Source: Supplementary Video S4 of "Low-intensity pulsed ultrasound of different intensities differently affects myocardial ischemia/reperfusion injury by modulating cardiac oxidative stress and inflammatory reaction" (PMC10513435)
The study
The authors apply LIPUS at 0.1, 0.5 or 2.5 W/cm² to rat hearts and to cultured human pluripotent stem cell-derived cardiomyocytes (hPSC-CMs), with or without ischemia/reperfusion (in culture: 3 h in low oxygen, then normal oxygen), and measure injury, cell death, oxidative stress and inflammation.

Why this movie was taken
It is one of eight movies, one per culture group, in which living hPSC-CMs are watched directly; the authors use the cells' beating as a sign of viability. This is the C-LIPUS2.5 group: control cells kept in normal oxygen (sham ischemia/reperfusion) and given 2.5 W/cm² LIPUS (1.0 MHz, through the culture baseplate, 20 min on days 1, 3 and 5). Single panel, transmitted-light microscopy in grey; no fluorescent marker or stain is described. Scale bar 100 µm. The day of filming and the frame interval are not stated, and no clock is printed.

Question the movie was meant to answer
How do normoxic hPSC-CMs look and beat after LIPUS at 2.5 W/cm², for comparison with sham-treated cells?

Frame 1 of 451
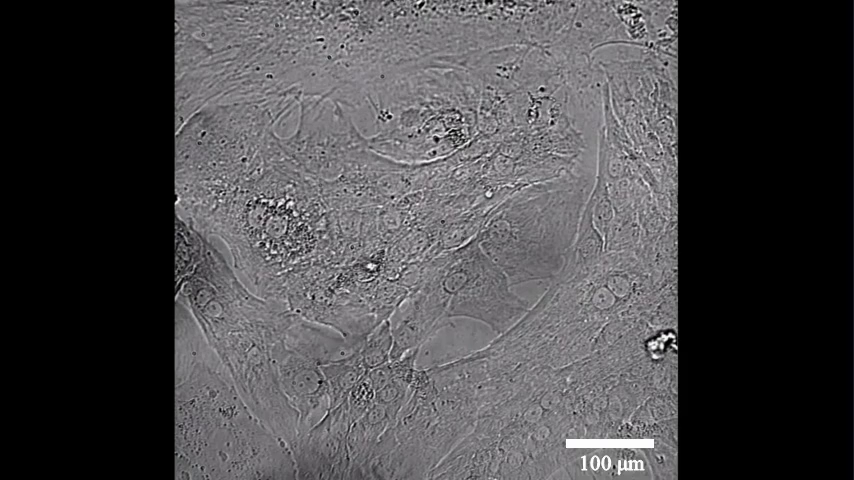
These human stem cell-derived cardiomyocytes form a thin contractile sheet, mechanically joined through cell-cell junctions. In such cells generally, an action potential opens L-type calcium channels, calcium (partly released from the sarcoplasmic reticulum) lets myosin pull on actin in the sarcomeres, and the cell relaxes as calcium is pumped away. Gap junctions pass the excitation on, so neighbours shorten nearly together, and immature cells pace themselves. Beating therefore tests membrane excitability, calcium handling, ATP supply and coupling all at once; here it asks whether 2.5 W/cm² ultrasound alone, without hypoxia, impairs any of them.

The cells are attached and widely spread, with round, smooth-edged nuclei and distinct nucleoli, some lying in close pairs that may belong to binucleate cells. Aligned fibrous texture runs along many cells, probably myofibril bundles, though sarcomeres are not resolved. Cell borders arc inward around bare gaps, as expected of a sheet under tension. Several cells carry dense granules around the nucleus, possibly vacuoles, lipid or lysosomes, and a few compact refractile clumps may be dead cells or debris; neither can be blamed on ultrasound without the sham culture. Widespread rounding or detachment is absent, but one still frame cannot show whether the sheet is beating or its contraction phase.

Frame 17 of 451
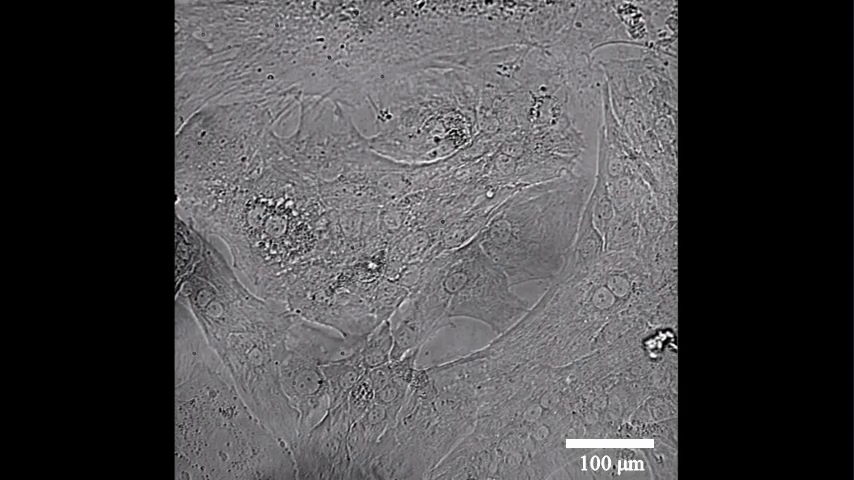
The sheet is probably relaxing from a beat already under way when filming starts. In the granule-rich cell beside the curved border, a dense smooth patch and faint fold present at frame 1 fade from frame 7 onward, and the granules spread about 0.6 µm back toward the border. Nuclei in the cells beyond it slide almost 2 µm, and the refractile clump on the opposite flank moves about 2 µm inward, while the paired nuclei near it and the granular cell on the far flank shift only about 0.6 µm. Regions move in different directions, which argues against stage drift.

The movement begins after several still frames, slows, and levels off by about frame 14. That gradual ending suits calcium leaving the myofilaments and elastic recoil; in single hPSC-CMs measured elsewhere, relaxation takes longer than contraction (PMC3984432). Some central nuclei return a few frames after the granule-rich cell has largely let go, so the sheet may not relax all at once. Rate and rhythm cannot yet be judged.

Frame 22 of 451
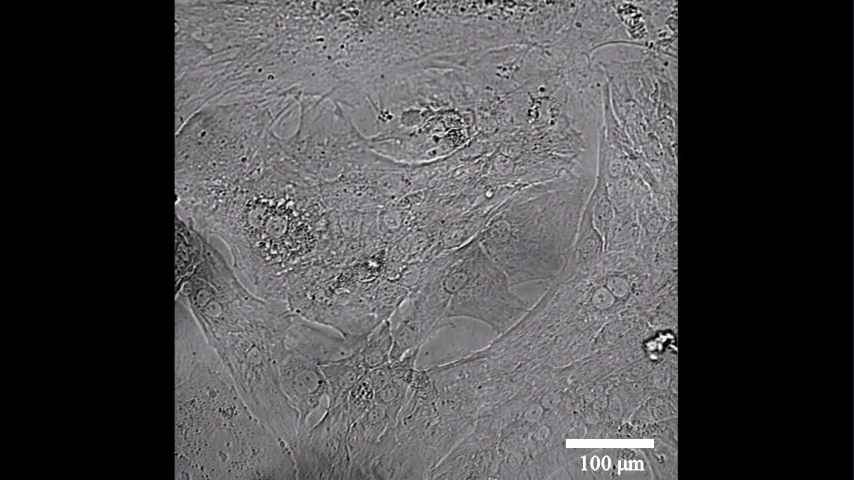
The sheet now contracts, reversing the earlier relaxation. In the granule-rich cell beside the curved border the granules draw almost 1 µm away from the border and pack together, while a dense smooth patch and a fold appear beside them. About half of this is present by frame 18, and the rest arrives at frame 22. Calcium release probably engages myosin here, and the cell bunches and thickens.

The beat is not confined to that cell. Nuclei just beyond it move back about 1.7 µm, the clump on the opposite flank moves about 1.8 µm along the flank, cells on both sides of the central bare gaps move 1-1.5 µm, and the paired nuclei near the clump shift about 0.7 µm. The strip beyond the granule-rich cell and the sparse far corner stay still, so this is not drift. Neighbours shortening in their own directions at nearly the same time suggests a shared excitation, though passive pulling adds to it. Frames in this file are sometimes held, so the two-step rise is not a safe measure of shortening speed. Active contraction persists after 2.5 W/cm², but rate and regularity need more cycles.

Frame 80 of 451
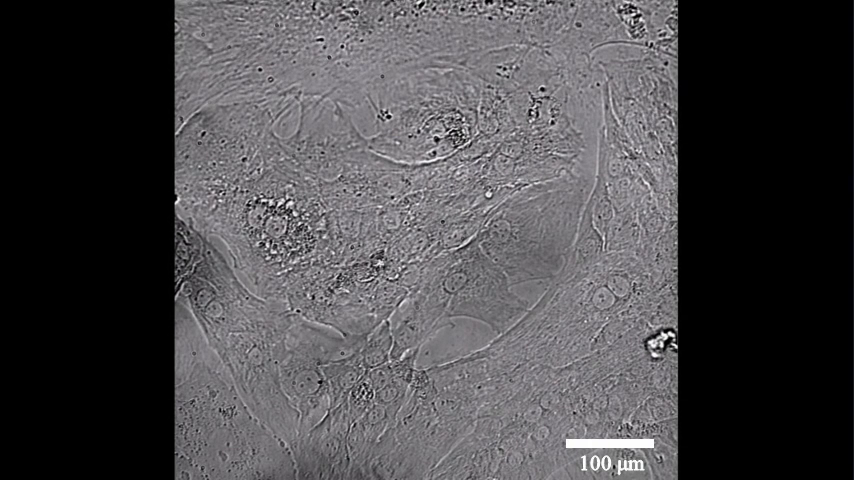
The granule-rich cell beside the curved border now beats repeatedly. It relaxes by about frame 27, contracts strongly at 40-42 and again at 58-60, and starts another beat at 76-77 that looks weak, probably because its crest falls between the recorded frames. Between beats the granules loosen and the patch and fold vanish, as expected when calcium is released and then cleared in each cycle. Onsets at 18, 40, 58 and 76 lie 18-22 frames apart, so the rhythm looks near-regular.

The sheet does not relax all together. At frames 78-80 the granule-rich cell has let go, but nuclei near the sheet's centre and the other granular cell are still displaced by about 0.6-0.9 µm. Those central cells therefore probably contract later or hold tension longer, which is more than passive dragging would give. The central refractile body creeps about 8 µm without returning, so it is not following the beat. Repeated shortening after 2.5 W/cm² indicates working excitation and relaxation, but needs the sham comparison.

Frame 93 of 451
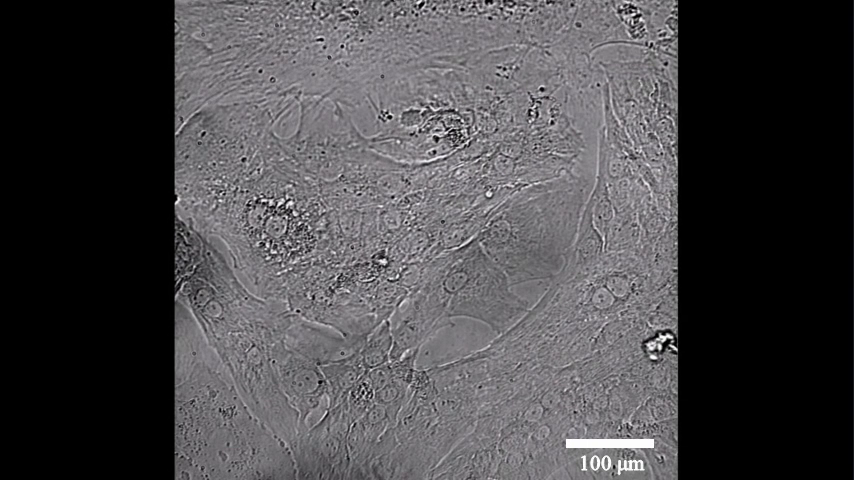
The granule-rich cell beside the curved border contracts again after an ordinary diastole. The central cells, the last to let go, drift back to their resting places by about frame 86, and the sheet is still through frame 92. At 93 the granules bunch, the dense smooth patch returns and the fold reappears beside the border, all within one frame. That abrupt onset fits calcium release engaging many myofibrils, although skipped or held frames make it an unsafe measure of speed.

The same frame moves much of the sheet. Nuclei beyond the granule-rich cell shift about 1.7 µm, the clump on the opposite flank moves about 2 µm along it, and the paired nuclei near the clump shift about 0.9 µm and look more contrasted. This near-synchrony suggests that junctions carry excitation, force or both across the sheet.

This onset follows the last by 17 frames, which keeps the rhythm near-regular. The central refractile body creeps another 4 µm one way, so it is probably loosely attached and says nothing about coupling.

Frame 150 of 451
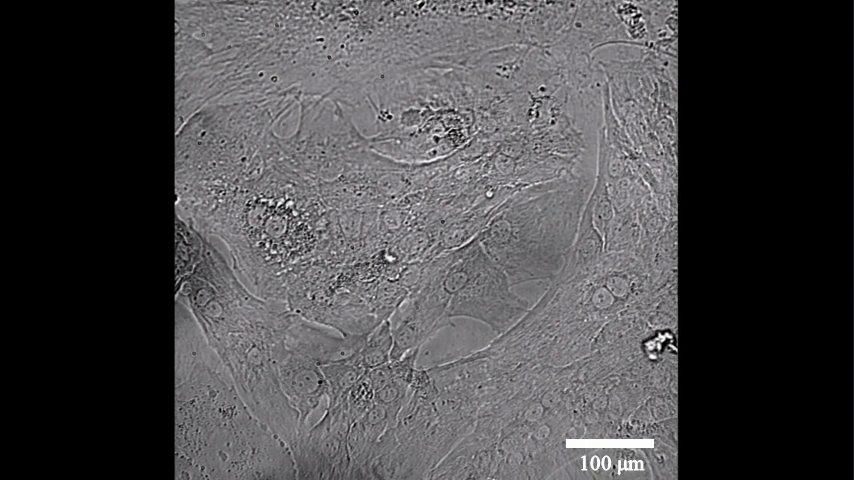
The granule-rich cell beside the curved border keeps a near-regular beat. It relaxes from the beat at 93 by about frame 99, contracts at 112-116 with its crest at 114, again at 132-134, and again at 150, when the strong patch and fold are back. The view at 112 therefore catches a rising contraction. Onsets lie 18-20 frames apart, and each beat is followed by loosened granules and a vanished fold, so calcium is probably released and then cleared well enough for full lengthening every cycle.

The rest of the sheet moves with each of these beats: the opposite flank, the cells around the bare gaps and the central cells are displaced and return every time. Such steady pacing suggests one dominant spontaneous pacemaker, whose site is not visible.

The central refractile body creeps about 9 µm over this interval without returning during relaxation, so it is probably loosely attached. The surrounding cells stay spread and joined.

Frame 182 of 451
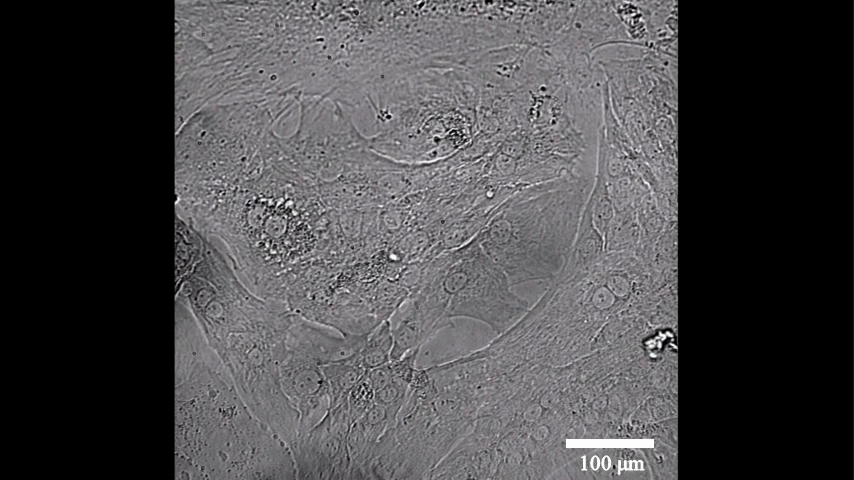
The granule-rich cell beside the curved border completes another full beat. It lets go of the previous contraction by frame 153, rests until 165, bunches strongly at 166-167 with the dense patch and fold restored, and is loose again from 168 to 182. The strongly contracted state therefore lasts only a few frames, so calcium is probably cleared from the myofilaments promptly and the cell spends most of each cycle at rest. The patch and fold return in nearly the same form, suggesting the same myofibrils pull on the same anchorage each time.

At 168 this cell has already relaxed, while nuclei near the centre of the sheet are still displaced by close to 1 µm and return only afterwards. This repeats the lag of the central cells in another beat, so it is probably a stable property of those cells.

The interval from 150 to 166 is 16 frames, a little shorter than most, so pacing is near-regular rather than exact. The neighbouring cells remain spread and joined.

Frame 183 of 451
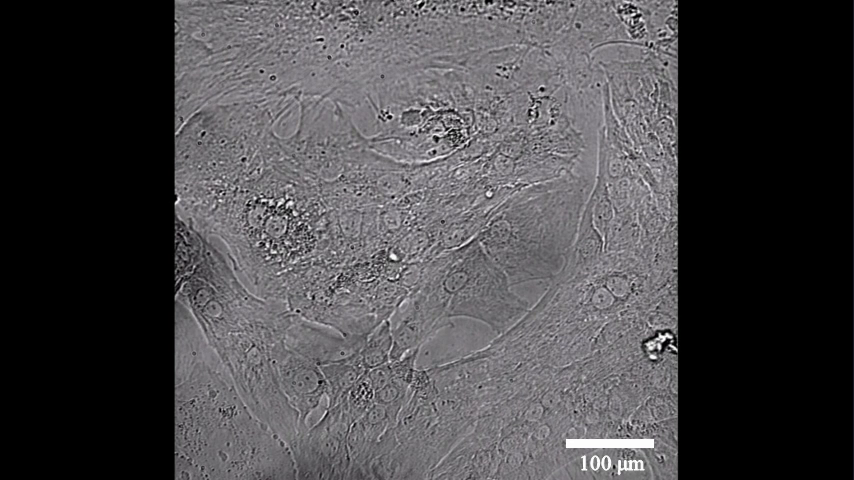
The granule-rich cell beside the curved border fires its next beat, going from relaxed to strongly contracted within a single frame: the dense smooth patch and fold are back, and its granules are displaced. This matches the abrupt onset I described earlier, probably calcium release engaging many myofibrils almost at once.

Other parts of the sheet respond in the same one-frame step. A smooth-edged process near the far gap narrows and brightens, and on the opposite flank the clump shifts about 1-2 µm while the paired nuclei gain contrast. Spread this fast suggests electrical coupling through gap junctions, but passive pulling through adhesions would also be nearly instantaneous at this frame rate.

Onsets caught closely at frames 22, 93 and 183 fit four and then five cycles of about 18 frames, strengthening the case for steady pacing. Real rate stays unknown without a frame interval, and any ultrasound effect needs the sham culture.

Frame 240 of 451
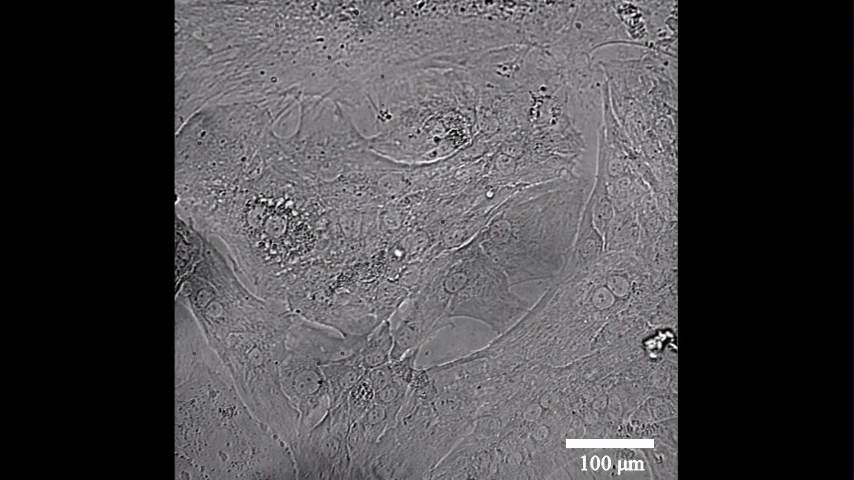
The granule-rich cell beside the curved border relaxes and then beats twice more. The contraction at 183 fades by about frame 190; the cell contracts again at 205-207 and at 223-227, each time with the dense patch and fold, and is loose from 228 through 240. Calcium is therefore probably released and cleared in every cycle without failure. The process near the far gap narrows and widens back with the same beats, as do the opposite flank and the cells around the bare gaps.

Onsets at 183, 205 and 223 lie 22 and 18 frames apart. The first gap is at the long end of what this culture has shown, but there is no skipped beat, so one steady spontaneous pacemaker remains the simplest reading.

The central refractile body creeps about 7 µm during this interval, through beats and rests alike, which supports loose attachment rather than contraction. Neighbouring cells remain spread and joined, so nothing here suggests injury.

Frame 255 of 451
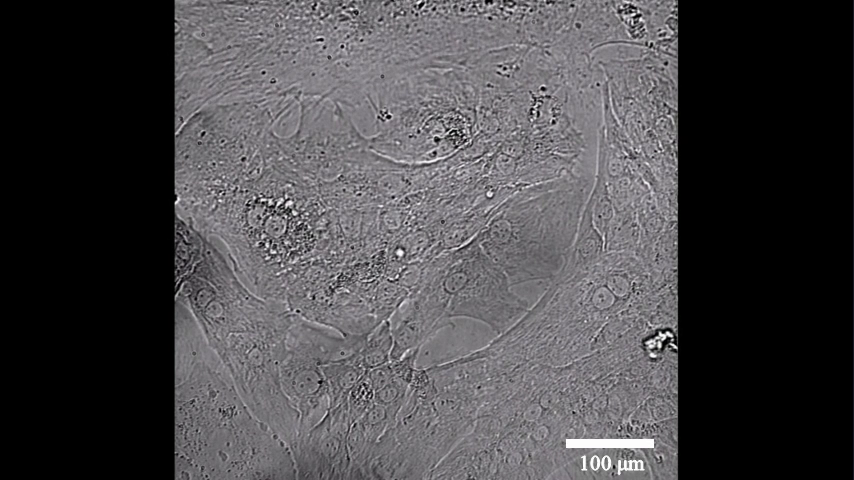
The granule-rich cell beside the curved border fires at the very start of this interval and then rests. At 241-242 its granules bunch and the dense patch and fold return; by 243 the patch has all but gone, and from about 247 to 255 the cell is fully loose. Its myofilaments are then probably at low calcium between action potentials.

The centre of the sheet again lags. At 243-245, after the granule-rich cell and the nuclei on the opposite side of the bare gaps have returned, central nuclei are still displaced by about 1 µm, and they settle over the next few frames. Calcium clearance or cross-bridge release may be slower in those cells, or their contraction may start later.

This onset follows the one at 223 by 18 frames, so the rest up to 255 is one ordinary diastole. The central refractile body creeps another 2 µm, again independent of the beat. The cells remain spread and joined.

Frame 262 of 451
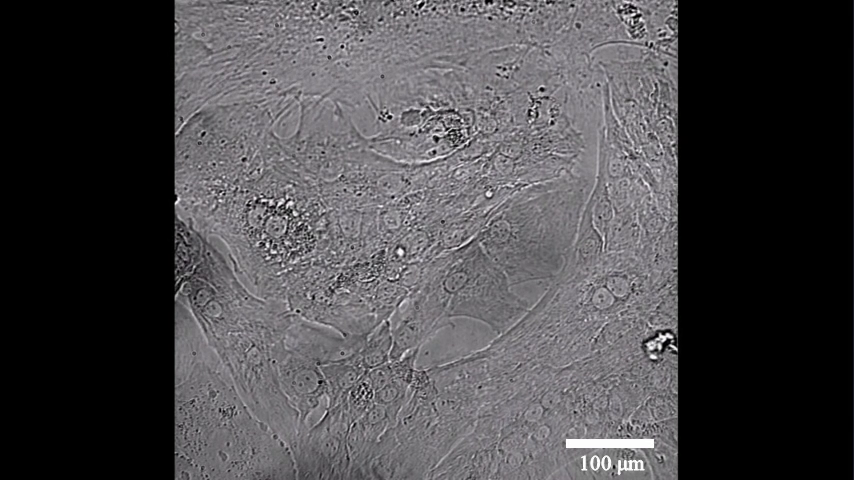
The granule-rich cell beside the curved border ends an ordinary diastole and contracts again. It is still relaxed at frame 257. At 258 a smooth patch and slight bunching appear, at about 40% of full displacement; this view is held through 261, and at 262 the patch is dense and the fold restored. Calcium probably engages myosin progressively, but held frames turn a smooth rise into steps, so contraction speed cannot be read from this.

The partial view is useful for order. At 258 the opposite paired nuclei and the cells beside the far gap are already about half displaced, while the central nuclei and the other granular cell have not begun to move. By 262 the process near the far gap has narrowed and brightened, and the clump has moved about 2 µm along its flank. The outer regions therefore start together, and the centre follows, which fits shared electrical excitation with a slower mechanical response in the central cells.

This onset comes 17 frames after the one at 241, so pacing stays near-regular.

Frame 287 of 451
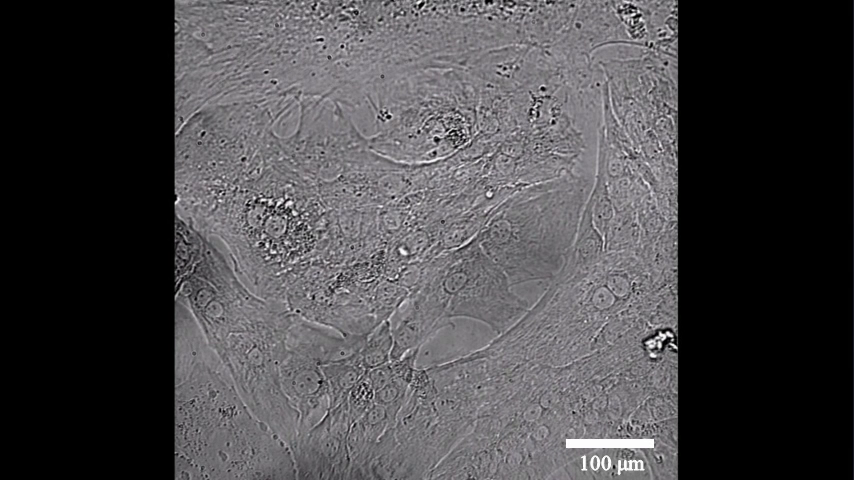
The granule-rich cell beside the curved border relaxes, rests and beats once more. The dense patch and fold are gone by about frame 265, so calcium has probably been removed promptly enough for elastic recoil to restore its resting shape. It is loose through 279, contracts strongly at 280-282, and is nearly relaxed again by 285-287. The process near the far gap widens, narrows and widens back with it.

This beat starts 22 frames after the onset at 258, at the long end of the intervals seen so far. Pacing is therefore near-regular with modest variation, and no beat is skipped. Spontaneously active cardiomyocytes reach threshold by their own slow depolarisation, so small differences between cycles are expected; their cause here is not visible.

The central refractile body shifts about 3 µm and elongates without returning, again suggesting loose attachment. The surrounding cells stay spread and joined.

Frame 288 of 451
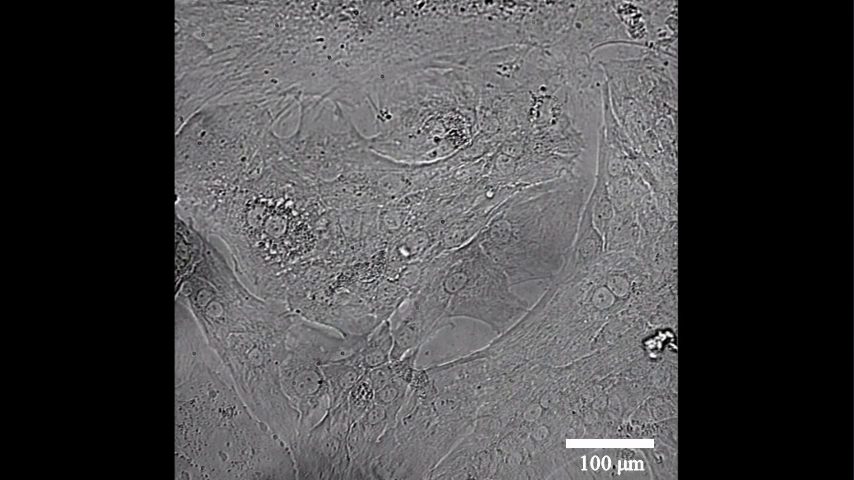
The sheet is completing its relaxation from the beat at 280, and no new beat has started. The granule-rich cell beside the curved border has its granules loosely arranged, with no dense smooth patch or fold, and the border and the process near the far gap hold their positions. Nuclei just beyond it move only a few tenths of a micrometre, in the direction of relaxation. Myofilament calcium is therefore probably low and elastic recoil almost finished.

Fine texture and several central nuclei look crisper without matching displacement, more likely a compression refresh than early shortening. Only reversible movement is safe evidence of contraction.

The central refractile body changes outline slightly while its surroundings stay still, consistent with loose attachment.

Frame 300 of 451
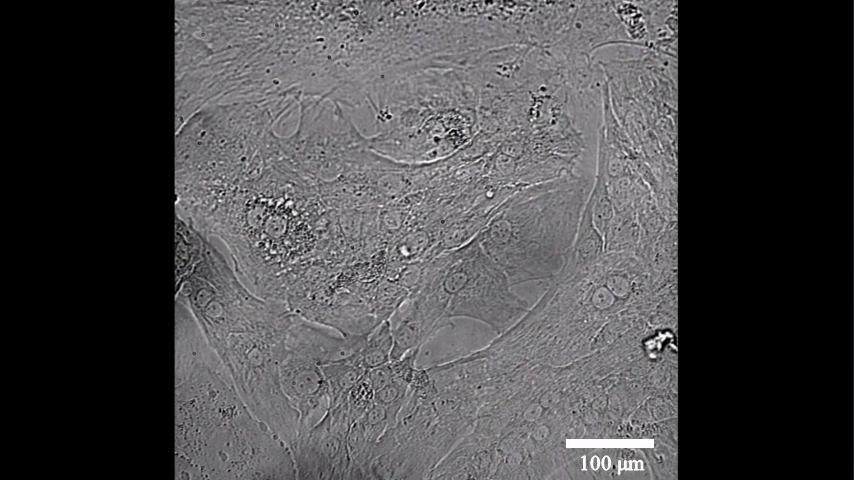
The sheet rests through an ordinary diastole and begins a new beat at its very end. The granule-rich cell beside the curved border keeps its granules loosely arranged from frame 288 to 299, with no dense patch or fold, and the border, the neighbouring nuclei and the process near the far gap hold position. Myosin is therefore probably disengaged at low calcium. At frame 300 a faint smooth patch appears beside the granules, at less than a fifth of full strength, and the clump on the opposite flank has moved about 0.5 µm, so calcium is probably just reaching the myofilaments in both places.

This onset falls 20 frames after the one at 280, within the range seen so far. The quiet is simply the interval between two spontaneous beats, not a failure of pacing. The central refractile body moves about 1 µm. The cells remain spread and joined.

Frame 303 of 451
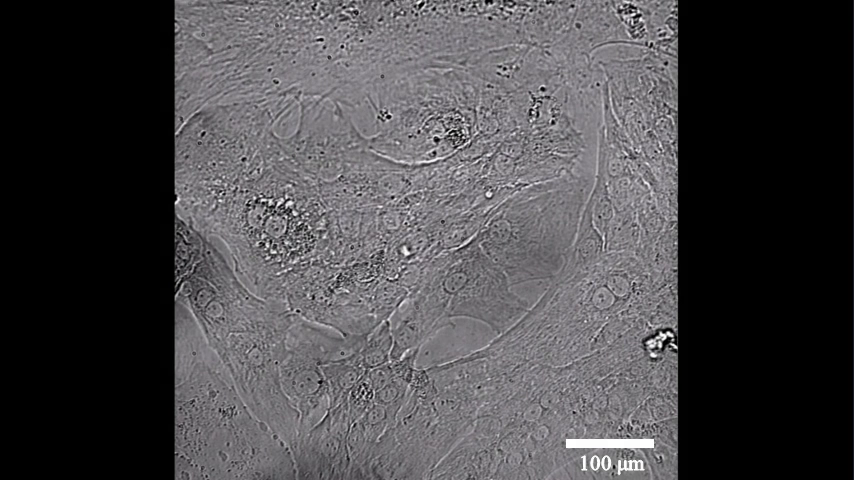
The granule-rich cell beside the curved border completes a short, strong beat. The faint patch of frame 300 becomes dense with the fold restored at 301, holds through 302, and has nearly gone at 303. Calcium probably rose, engaged myosin and was cleared enough for elastic recoil within about three frames. The large nucleus in the cell below shifts about 1 µm with the contraction and returns by 303, and the nuclei on the opposite flank do the same, so these regions share both the rise and the fall.

The central nuclei do not. At 303 they have moved about 1 µm in their own direction, just as the rest of the sheet lets go. Passive dragging would end when the pull ends, so these cells are probably contracting later by themselves.

The beat starts 20-21 frames after the one at 280, in keeping with near-regular pacing.

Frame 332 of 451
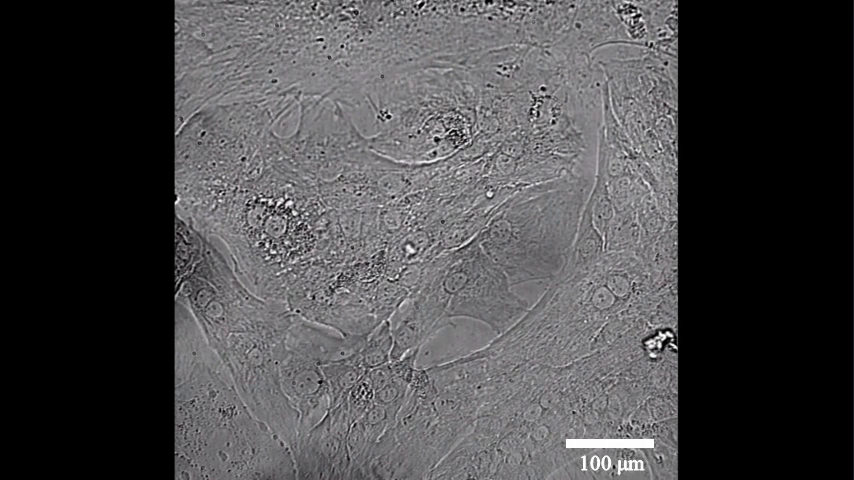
The sheet relaxes, beats once and relaxes again. The granule-rich cell beside the curved border is loose from about frame 307 to 317. At 318-321 a moderate smooth patch and slight bunching are present, and by 326 they have gone. This view catches a beat already past its crest: nuclei just beyond the cell and the other granular cell are almost fully displaced, and the clump on the opposite flank has swung outward, as they do late in a beat. The crest itself probably fell in the held frames just before 318. The beat therefore comes about 17 frames after 301 and need not be weaker than the others.

The cell is then at rest to 332, with low calcium and elastic recoil complete.

The central refractile body creeps almost 6 µm in one direction without return, while nearby nuclei go back to their places after the beat. At beat rates reported for single hPSC-CMs, 12-66 per minute (PMC3984432), that would be micrometres per second or near it, too fast for ordinary cell crawling, so drift of a loosely attached body remains likelier. The cells remain spread and joined.

